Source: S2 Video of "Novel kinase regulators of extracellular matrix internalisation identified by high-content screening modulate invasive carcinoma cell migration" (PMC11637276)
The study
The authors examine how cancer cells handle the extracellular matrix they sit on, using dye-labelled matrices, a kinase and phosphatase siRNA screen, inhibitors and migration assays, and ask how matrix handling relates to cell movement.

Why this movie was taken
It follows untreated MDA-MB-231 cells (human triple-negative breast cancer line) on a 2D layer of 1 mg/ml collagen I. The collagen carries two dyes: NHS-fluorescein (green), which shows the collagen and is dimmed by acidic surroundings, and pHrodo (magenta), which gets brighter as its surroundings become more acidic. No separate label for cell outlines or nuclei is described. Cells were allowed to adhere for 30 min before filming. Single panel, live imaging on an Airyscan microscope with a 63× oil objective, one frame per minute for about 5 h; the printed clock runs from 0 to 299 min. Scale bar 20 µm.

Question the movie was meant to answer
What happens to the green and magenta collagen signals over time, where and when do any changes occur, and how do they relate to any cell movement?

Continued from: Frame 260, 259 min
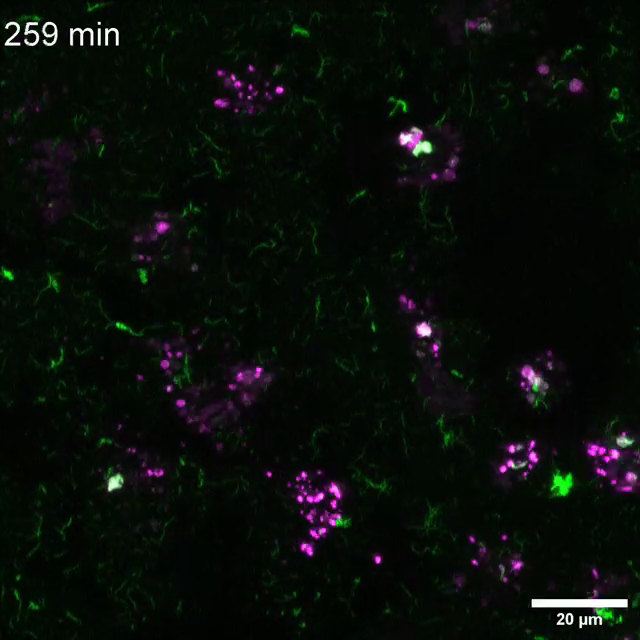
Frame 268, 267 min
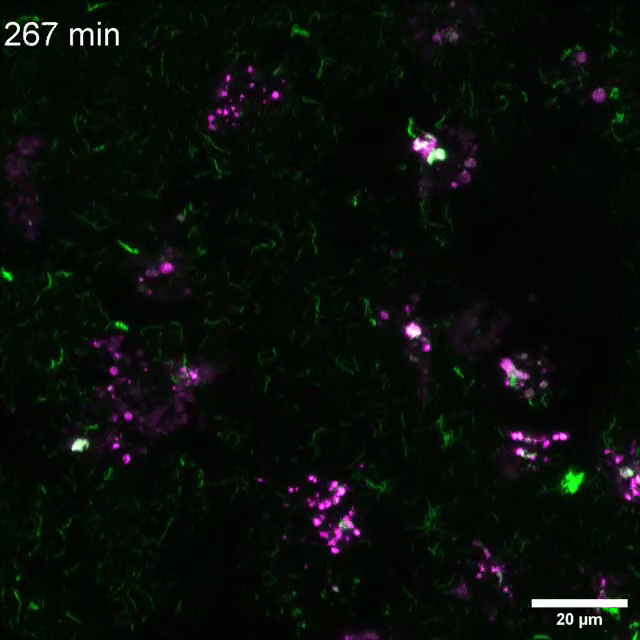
The cells keep moving with acidified cargo, and collagen at their edges reaches different fates. The large lower-central cell advances about 12 µm, spreading its pHrodo spots forward as its rear corner follows. The faint neighbour carries its clump, now a compact mixed-dye body, about 11 µm; pHrodo in it has nearly levelled off. The lower-left pHrodo-rich cell gathers spots around the fluorescein-bright knot, which ends among them with mixed-dye signal. That fits early engulfment, though overlapping vesicles could look the same.

The ring-shaped cell elongates mainly between 264 and 266 min, drawing vesicles into a row about 11 µm long. Its internal strand stays fluorescein-positive and the large mass moves only about 2 µm, so towing eases. At the upper right, the trailing fibril reaches the load without an obvious pHrodo gain.

The short fibril and its pale companion move 7–11 µm opposite to the cell I named as their carrier, which weakens that assignment; an unseen cell crossing its path or rearward flow over its surface could explain this.

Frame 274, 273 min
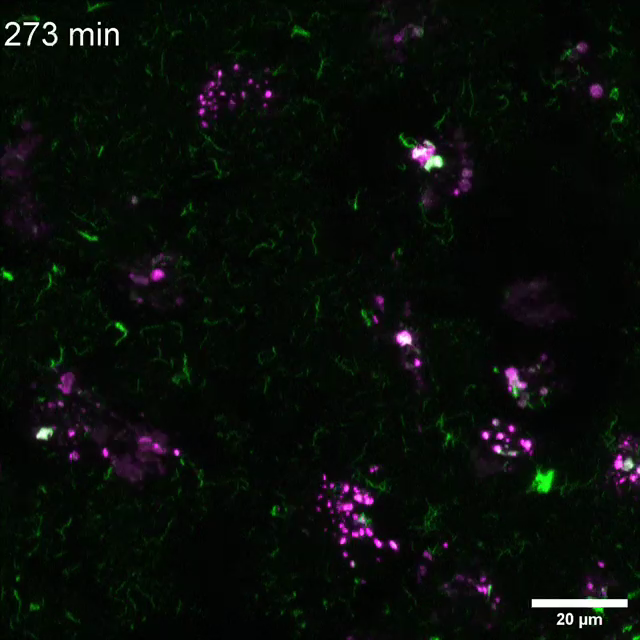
The cells release stretched parts in quick steps, and the collagen attached to them moves in the same bursts. The ring-shaped cell shortens from its row back to a ring by 268 min. The large, still unacidified mass then moves about 6 µm with it, mostly at 269–271 min, so towing has resumed, as expected if contraction re-tensions the link.

The large hazy cell loses its rear corner between 270 and 271 min and narrows. The mixed-dye clump near its opposite end moves about 8 µm and the two now overlap, but the faint neighbour's bright pHrodo spot stays 8–10 µm from the clump as it has since before 250 min. The neighbour therefore remains the likelier carrier. In the pHrodo-rich cell, the knot travels about 4 µm with the vesicles, supporting engulfment or tight holding. A spot reaches outward by 272 min, then partly returns, fitting transport in a thin protrusion.

The cargo-poor cell backs away about 13 µm. The short fibril and pale companion move about 9 µm while the suspected carrier barely shifts, so an unseen cell is likelier.

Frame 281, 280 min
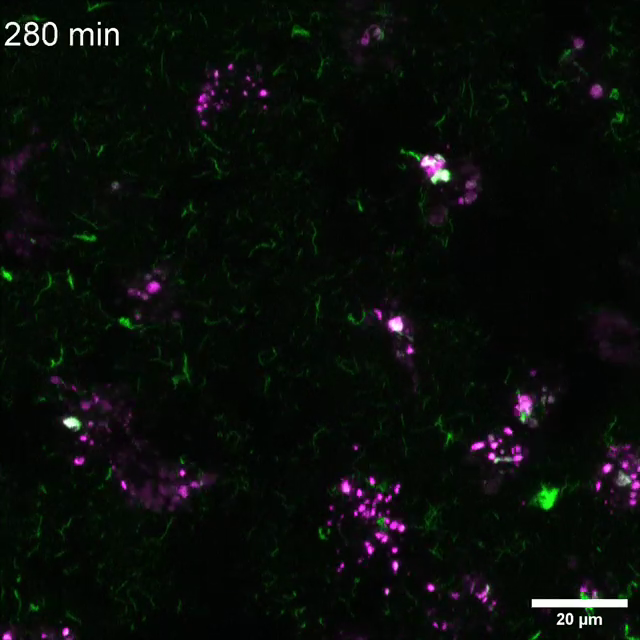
The cells keep treating acidified collagen as cargo and unacidified collagen as a load. The pHrodo-rich cell packs its vesicles together around 275–276 min, then spreads them into an open star by 280 min, moving about 5 µm. The fluorescein-bright knot moves with them and stays among them, strengthening the case for engulfment or tight holding. A few pHrodo spots lie well beyond its edge, toward the cell below; they may be in a thin protrusion or belong to that neighbour.

The large hazy cell shifts its body about 8 µm. The mixed-dye clump barely moves until 278 min, then travels about 6 µm, and the neighbour's pHrodo spot again keeps its distance from it. The clump's different timing from the hazy body also fits a separate carrier lying against that cell.

The ring-shaped cell's strand straightens among pHrodo vesicles but keeps fluorescein, so its acidification still looks incomplete. The large mass moves about 4 µm with this cell's haze and compacts without pHrodo gain. The cargo-poor cell travels about 17 µm, mainly around 275–278 min, again showing that rapid migration does not require a heavy acidified load.

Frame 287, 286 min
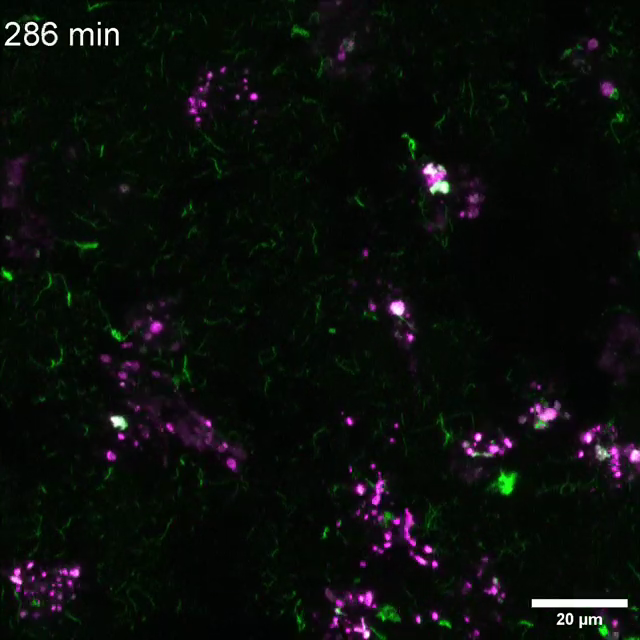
The cells reel in towed collagen while acidified vesicles follow their changing shapes. The ring-shaped cell moves about 5 µm, but its large collagen mass covers nearly 9 µm at a steady pace, closing the gap between mass and internal strand from about 11 to 8 µm. That fits sustained actomyosin retraction of a tether; both mass and strand keep their fluorescein, so engulfment or acidification remains incomplete.

The large hazy cell straightens from a curve into a spindle between 282 and 283 min, a pHrodo spot at its leading tip. The mixed-dye clump moves about 10 µm with the neighbour's pHrodo spot beside it, more steadily than the hazy body, so the neighbour probably carries it alongside.

The pHrodo-rich cell elongates by 286 min, its vesicles drawn into rows, probably along cytoskeletal tracks in narrow extensions. The knot shifts barely 1–2 µm, so vesicles can move independently of it. Two more pHrodo-loaded cells enter from below, one with mixed-dye material, suggesting that uptake is widespread.

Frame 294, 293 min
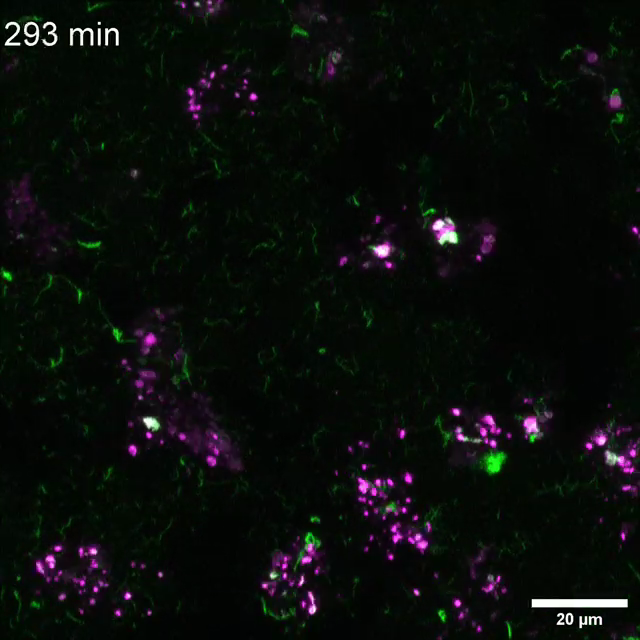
The cells move in short contractile jerks, and their collagen loads follow the same rhythm. The mixed-spot cell advances about 12 µm between 287 and 290 min as its trailing pHrodo spots gather into a compact body, as expected when rear adhesions release. The upper-right cell covers about 11 µm, over half of it between 291 and 292 min. Its fibril jumps in the same step, closing the gap from roughly 9 to 5 µm without pHrodo gain, again fitting tail retraction.

The ring-shaped cell's mass first drifts away, then snaps back about 6 µm after 292 min, so the steady reeling I described was temporary and the tether looks elastic. The mixed-dye clump and the neighbour's pHrodo spot move 4–7 µm together alongside the hazy cell.

From below, a cell carrying mixed-dye rods moves about 15 µm, with fluorescein-bright strands now curved around it; it has probably pulled out the clump beside it. In the pHrodo-rich cell, vesicle rows redisperse within a minute while the knot barely moves.

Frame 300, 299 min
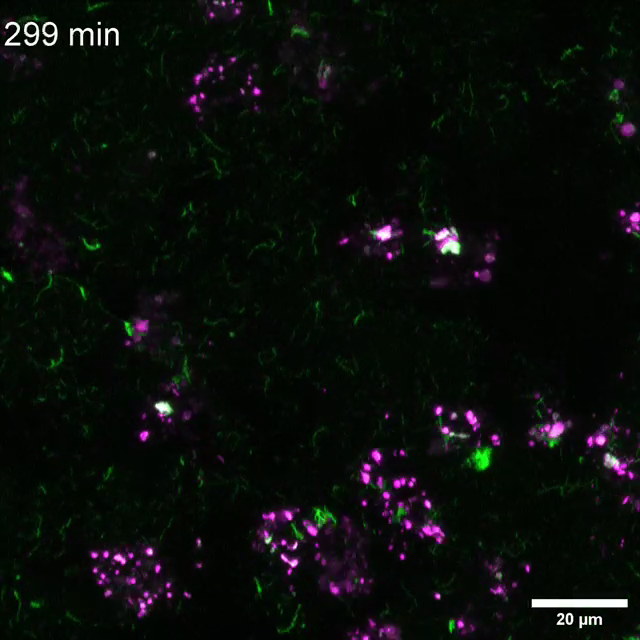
The large hazy cell makes its biggest jump of the late movie. Its body, still with pHrodo spots, moves about 22 µm between 295 and 296 min, a further 12 µm by 297 min, and re-rounds 35–40 µm from its start by 298 min, beside the cell carrying mixed-dye rods. That is too fast for steady crawling and suggests sudden rear detachment under actomyosin tension. The mixed-dye clump stays behind with the neighbour's pHrodo spot, shifting only about 4 µm sideways, which confirms that the hazy cell was not carrying it.

The rod-carrying cell moves about 8 µm, loosening its fluorescein-bright tangle and leaving strands behind. The pHrodo-rich cell elongates while its knot barely moves. The ring-shaped cell and its unacidified mass shift 2–3 µm together.

After five hours, acidified collagen probably sits in mobile endolysosomes, while gathered collagen outside can stay fluorescein-bright. Both travel with migrating cells, but this movie cannot show whether uptake drives migration.

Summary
MDA-MB-231 cells appear to gather collagen by traction, tow it, and take part of it into acidic compartments as they migrate. At 0 min most collagen is a fluorescein-bright fibril mesh with little pHrodo signal. By 38 min cells are bundling fibrils and leaving fluorescein-poor ground, and by 76 min pHrodo spots have multiplied in several cells. Gathered masses then convert. The lower clump, towed unacidified until about 115 min, shrinks and gains pHrodo throughout by 152 min, and is carried as one mixed-dye spot to the end. The upper-right ring is swept together between 120 and 127 min and gains pHrodo to 186 min. The lower-left clump converts from about 235 to 254 min. A mass near the right edge stays fluorescein-bright to the end. By 186 min most visible cells carry many pHrodo spots, some having entered the field already loaded. Cells advance in bursts, their vesicles clustering, lining up or spreading with cell shape, and collagen that is probably outside is towed through compliant links, probably by actomyosin tension. Some tow assignments stay uncertain because cell outlines are unlabelled.

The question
The movie answers most of it. It shows clearly that pHrodo rises in spots and whole clumps that travel with cells (compare 0, 76, 152 and 254 min), while fibrils away from cells gain none. This fits uptake followed by acidification, though membranes and lysosomes are unlabelled. Fluorescein is displaced into bundles and masses (38, 127, 186 min) and is weak in many pHrodo-rich spots, while mixed-dye bodies probably mark incomplete acidification or digestion. The mesh away from cells dims by nearly half over the first 140 min without pHrodo gain, so bleaching or focus, not acid, probably explains that fading. Loaded cells move quickly (152–186 min), but so does a cargo-poor cell (257–258 and 275–278 min). The signals therefore accompany movement, but whether uptake drives it is not tested.

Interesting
1. Gathered collagen may wait over an hour before acidifying, then convert within tens of minutes. The lower clump is in view from 38 min but converts mainly at 116–152 min; the lower-left clump, in view from about 157 min, raises its pHrodo-to-fluorescein ratio from 0.09 to 0.68 between 235 and 254 min as its area falls from 22 to 9 µm². The right-edge mass also shrinks, from 25 to 14 µm², yet its ratio stays near 0.09, so compaction alone does not raise pHrodo. The delay could be set by size, compaction or closure of the engulfing membrane. Confidence is high for the conversion, moderate for engulfment as its cause. Test: membrane and LAMP1 labels, a surface-quenching dye, and macropinocytosis, protease or myosin inhibitors.

2. The large hazy cell relocates 35–40 µm between 295 and 298 min, after an earlier step of about 17 µm between 215 and 216 min that followed a stretched tail; sudden rear release may explain both. Confidence is moderate: intermediate positions are visible, but outlines are not labelled. Test: membrane and nuclear labels, seconds-scale imaging, and myosin or integrin perturbation.

3. Single pHrodo spots appear about 10–15 µm beyond the lower-left cell and are back near it within minutes (236–238, 245–248 min). They may be endolysosomes shuttling in thin protrusions. Confidence is moderate to low, because different vesicles may be involved. Test: microtubule and LAMP1 labels, with nocodazole.

